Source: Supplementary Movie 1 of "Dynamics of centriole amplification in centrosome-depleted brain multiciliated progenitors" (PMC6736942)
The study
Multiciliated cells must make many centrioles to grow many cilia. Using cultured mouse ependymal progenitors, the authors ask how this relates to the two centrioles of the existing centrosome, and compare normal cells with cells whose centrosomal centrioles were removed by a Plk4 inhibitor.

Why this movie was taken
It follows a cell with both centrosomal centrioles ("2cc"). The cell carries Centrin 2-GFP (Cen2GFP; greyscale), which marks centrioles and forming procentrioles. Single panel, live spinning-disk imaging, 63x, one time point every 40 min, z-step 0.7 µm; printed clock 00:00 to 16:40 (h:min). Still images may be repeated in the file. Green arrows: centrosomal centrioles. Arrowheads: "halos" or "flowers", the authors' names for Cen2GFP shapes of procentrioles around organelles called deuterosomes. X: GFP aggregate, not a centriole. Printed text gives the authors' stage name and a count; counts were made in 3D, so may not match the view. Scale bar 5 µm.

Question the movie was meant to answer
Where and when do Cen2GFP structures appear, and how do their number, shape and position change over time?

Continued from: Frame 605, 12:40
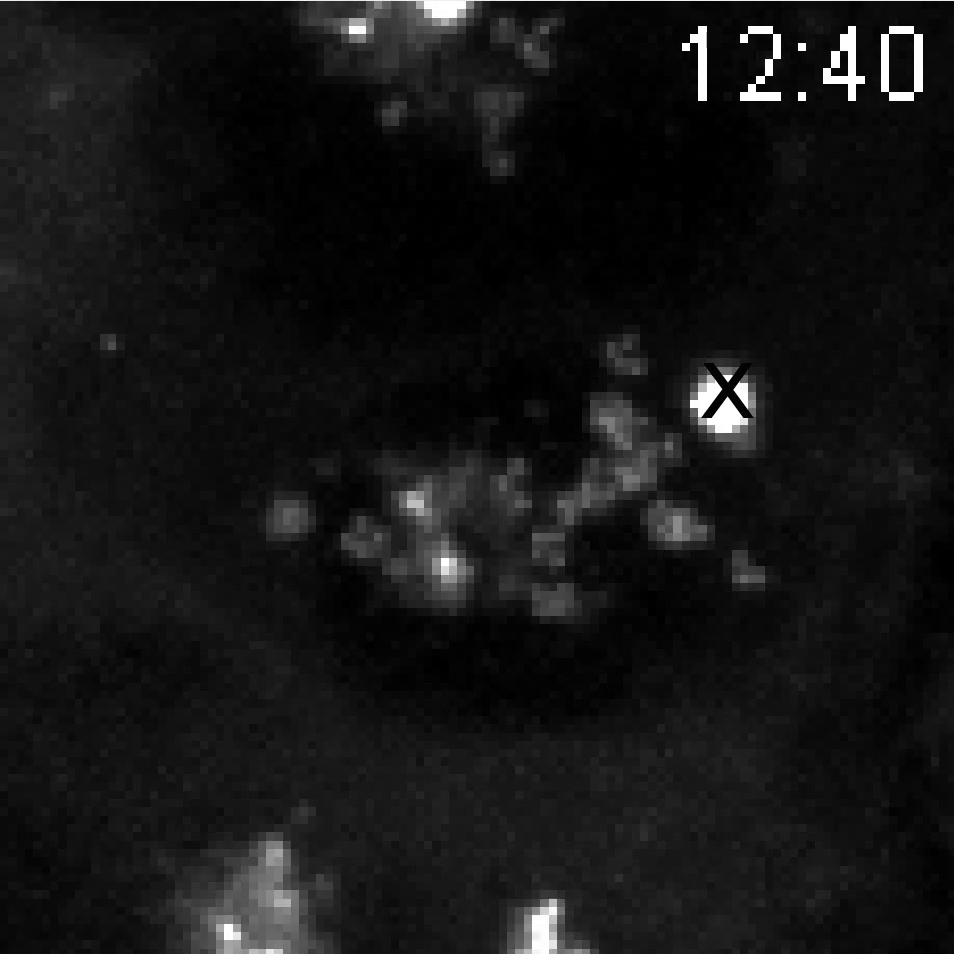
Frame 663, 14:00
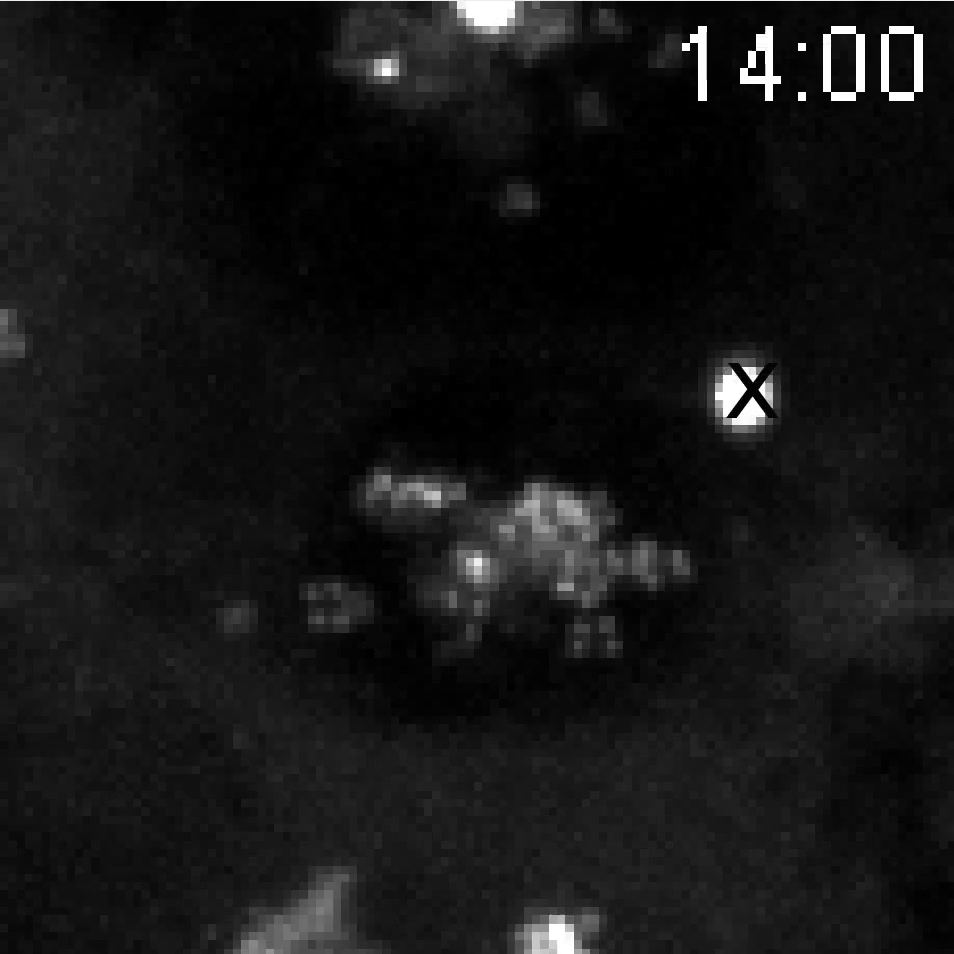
The cell has switched from making procentriole-bearing deuterosomes to growing their procentrioles together: the authors mark G-phase at 13:20, with 14 flowers. That equals the 14 halos at 09:20, so net halo production had probably stopped well before.

At 13:20 several rims already break into separate Cen2GFP foci around dim centres. By 14:00 this is clearest in a ring of about five or six foci on one side of the centrosome and a cluster of four on the other. It fits procentrioles elongating and loading centrin on shared deuterosomes. Their near-simultaneous change suggests a cell-wide signal; in other work, the mitotic oscillator, including CDK1 and PLK1, controls this step (PMC13142301).

Most flowers have drawn nearer the centrosome, from about 4 to under 3 µm on average since 12:40, while the GFP aggregate kept its distance, so this is not simply bulk shift. The glow near the centrosome is no weaker than in late amplification, so the flowers are not visibly draining the cloud. One centriole stays distinct, with small foci beside it that might be its own procentrioles; the other probably lies within the elongated cluster.

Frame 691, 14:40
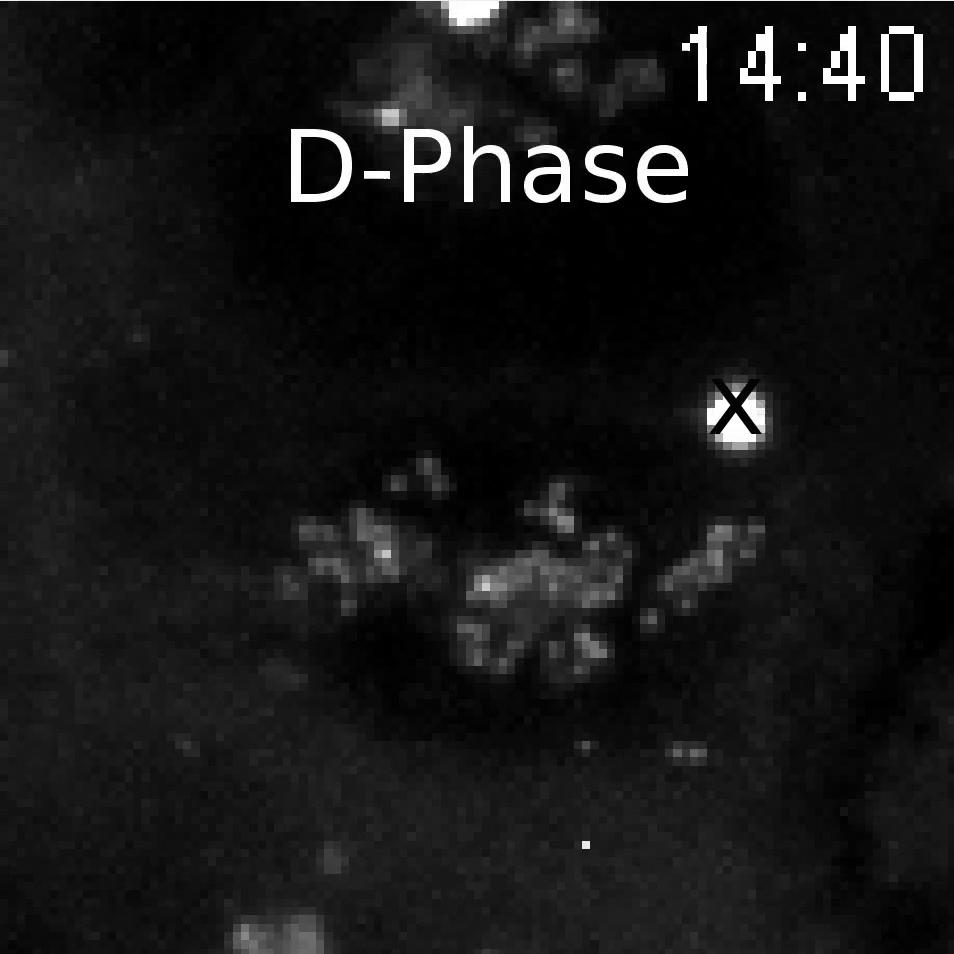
The cell has begun to release its new centrioles from the deuterosomes that built them: the authors mark D-phase at 14:40, only 80 min after G-phase at 13:20, following more than 13 h of amplification. In other work, APC/C and PLK1 activity are needed for this disengagement, much as at mitotic exit (PMC6220262); nothing here reports it.

The compact 14:00 arrangement has loosened, with the Cen2GFP foci now spread over a wider band and one elongated group standing apart on the aggregate's side. The aggregate barely moved, so this is not bulk shift. Rings like those at 14:00 are harder to pick out, and many foci lie in irregular clusters, as expected for partial detachment. Most remain grouped, so dispersal has only started.

Two brighter foci, about 2.8 µm apart, are probably the centrosomal centrioles, one among each of two groups. They still outshine the newer foci, but by less than the centrioles outshone the halos during amplification. Part of that narrowing comes from these two being dimmer themselves, so it is only weak evidence that procentrioles have loaded centrin; focus or crowding could contribute.

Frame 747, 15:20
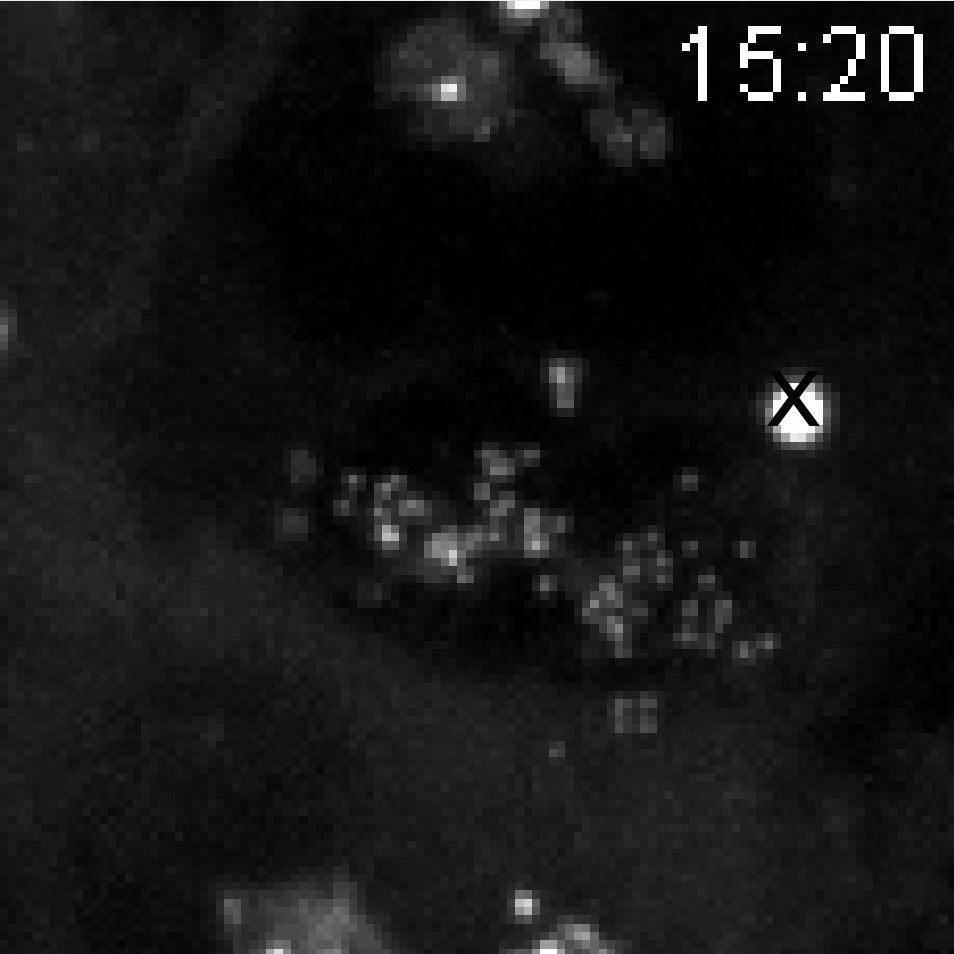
The cell is carrying disengagement forward: procentrioles that were packed together at 14:40 are separating into individual Cen2GFP foci. The central mass and the elongated group near the aggregate have given way to many distinct dots, several of them single, as expected once links to deuterosomes are cut. Release is incomplete. One open ring and a square of four foci remain, and may be procentrioles still held around a deuterosome or only just freed.

The foci still span about 11–12 µm, much as before, so the centrioles have mostly loosened locally rather than dispersed across the cell. The aggregate moved about 1.4 µm, so some displacement is probably bulk shift. An elongated body now stands apart from the band, its origin unclear.

Two brighter foci, about 1.7 µm apart, may be the centrosomal centrioles, but they can no longer be told securely from new ones. A neighbour still has a cloud with halo-like bodies beside it, so each cell probably keeps its own timetable.

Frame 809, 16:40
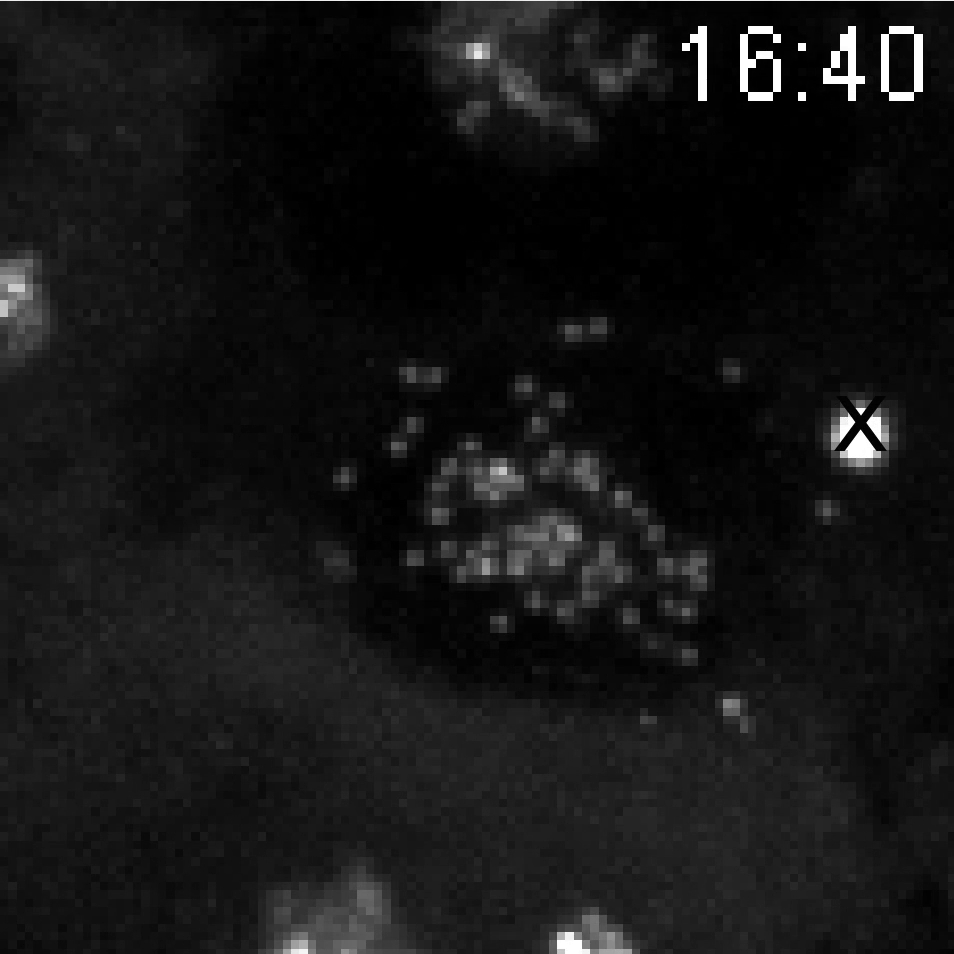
The cell has almost finished freeing its new centrioles. The open ring and the square of four at 15:20 can no longer be picked out, and by 16:40 roughly 40–60 Cen2GFP foci can be resolved, mostly as single dots, short rows or pairs. That far exceeds the 14 flowers, as expected if each deuterosome released several procentrioles. A few brighter clumps remain, either still attached or overlapping in this view.

The foci have also rearranged: the long band becomes a wedge with a tail, still about 12 µm long, at 16:00, then a rounder patch about 6–7.5 µm across, with singles lying out to about 6 µm from its centre. Release therefore combines regrouping of most centrioles with outward scatter of a few. The new basal bodies should next dock at the apical membrane and grow cilia, but nothing here reports either.

The centrosomal centrioles can no longer be identified securely: the two brightest foci lie about 2.4 µm apart, but others are nearly as bright. The movie places early halos around the centrosome and its cloud, but never resolves one leaving a centriole, so their birthplace remains open.

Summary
To make enough basal bodies for many cilia, this ependymal progenitor builds procentrioles in groups, then matures and releases them almost together. From other work, deuterosomes carry most of these groups, in addition to the centrosomal centrioles.

At 00:00 the cell has two centrosomal centrioles in a patchy Cen2GFP cloud and one faint halo. Amplification is slow at first (two halos at 02:40), then quickens: five at 04:00, seven at 04:40, eight at 06:00, ten at 06:40 and 14 at 09:20. The cloud repeatedly forms and loses lobes and arms and weakens by about a third between 02:40 and 06:40, while halos shift around it without streaming steadily outward.

At 13:20 growth phase is marked with 14 flowers, whose separate foci surround dim centres, clearest at 14:00, probably because procentrioles elongate and load centrin. Disengagement is marked at 14:40. By 16:40 roughly 40–60 foci are resolved, mostly single or in small groups. In other work, CDK1, PLK1 and APC/C control these transitions (PMC13142301); none is reported here, nor are docking or ciliation.

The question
The movie answers this partly. Timing, shape and number are clear: faint halos accumulate from one to 14 (00:00–09:20), become flowers (13:20–14:00), then dissolve into dozens of separate foci (14:40–16:40).

Position is clear only in outline. Early halos lie mostly 2–5.5 µm from the nearer centriole, beside or just outside the cloud (03:20–07:20), and reach 7 µm at 10:00; flowers draw closer at 14:00, and freed foci form a patch with scattered singles at 16:40.

Birthplace is unresolved. Halos sometimes touch cloud arms (06:00, 08:40), but none is seen leaving a centriole. The 40-min gaps, cloud glow and single view could hide such a step. The companion movie of a cell without centrosomal centrioles also shows a Cen2GFP cloud, halos (one to nine), flowers and release, so existing centrioles are not essential there. In other work, a pericentrosomal "nest" containing Deup1, pericentrin and centrin precedes deuterosomes, which emerge from it (PMC13142301).

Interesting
1. The halo count is 14 at both 09:20 and 13:20, so the cell may stop net production about 4 h before growth. The cell without centrosomal centrioles shows a similar gap: nine halos at 22:00 and nine flowers at 26:40. This could be a maturation delay or a threshold for CDK1 activation. Confidence is moderate, with no counts printed between. Test with frequent 3D counts, a CDK activity sensor and timed CDK1 inhibition.

2. Cloud lobes and arms often give way to discrete bodies, and the cloud weakens while the count rises from two to ten, then holds roughly level into growth phase. It may be an assembly zone or centrin reservoir used mainly in early amplification. Confidence is low to moderate: a neighbour's cloud faded much less, which argues against bleaching alone, but spreading or a changed plane could mimic this. Test with Cen2GFP photobleaching or photoconversion, plus Deup1 and pericentriolar markers.

3. The centrosomal centrioles reversibly separate: about 0.8 µm at 00:00, 2.8 µm at 08:40, 1.1 µm at 11:20. Their linker may be loose, with microtubules changing their spacing. Confidence is moderate for the change, because tilting would alter projected distance, and low for the cause. Test with 3D tracking, rootletin labelling and microtubule depolymerisation.

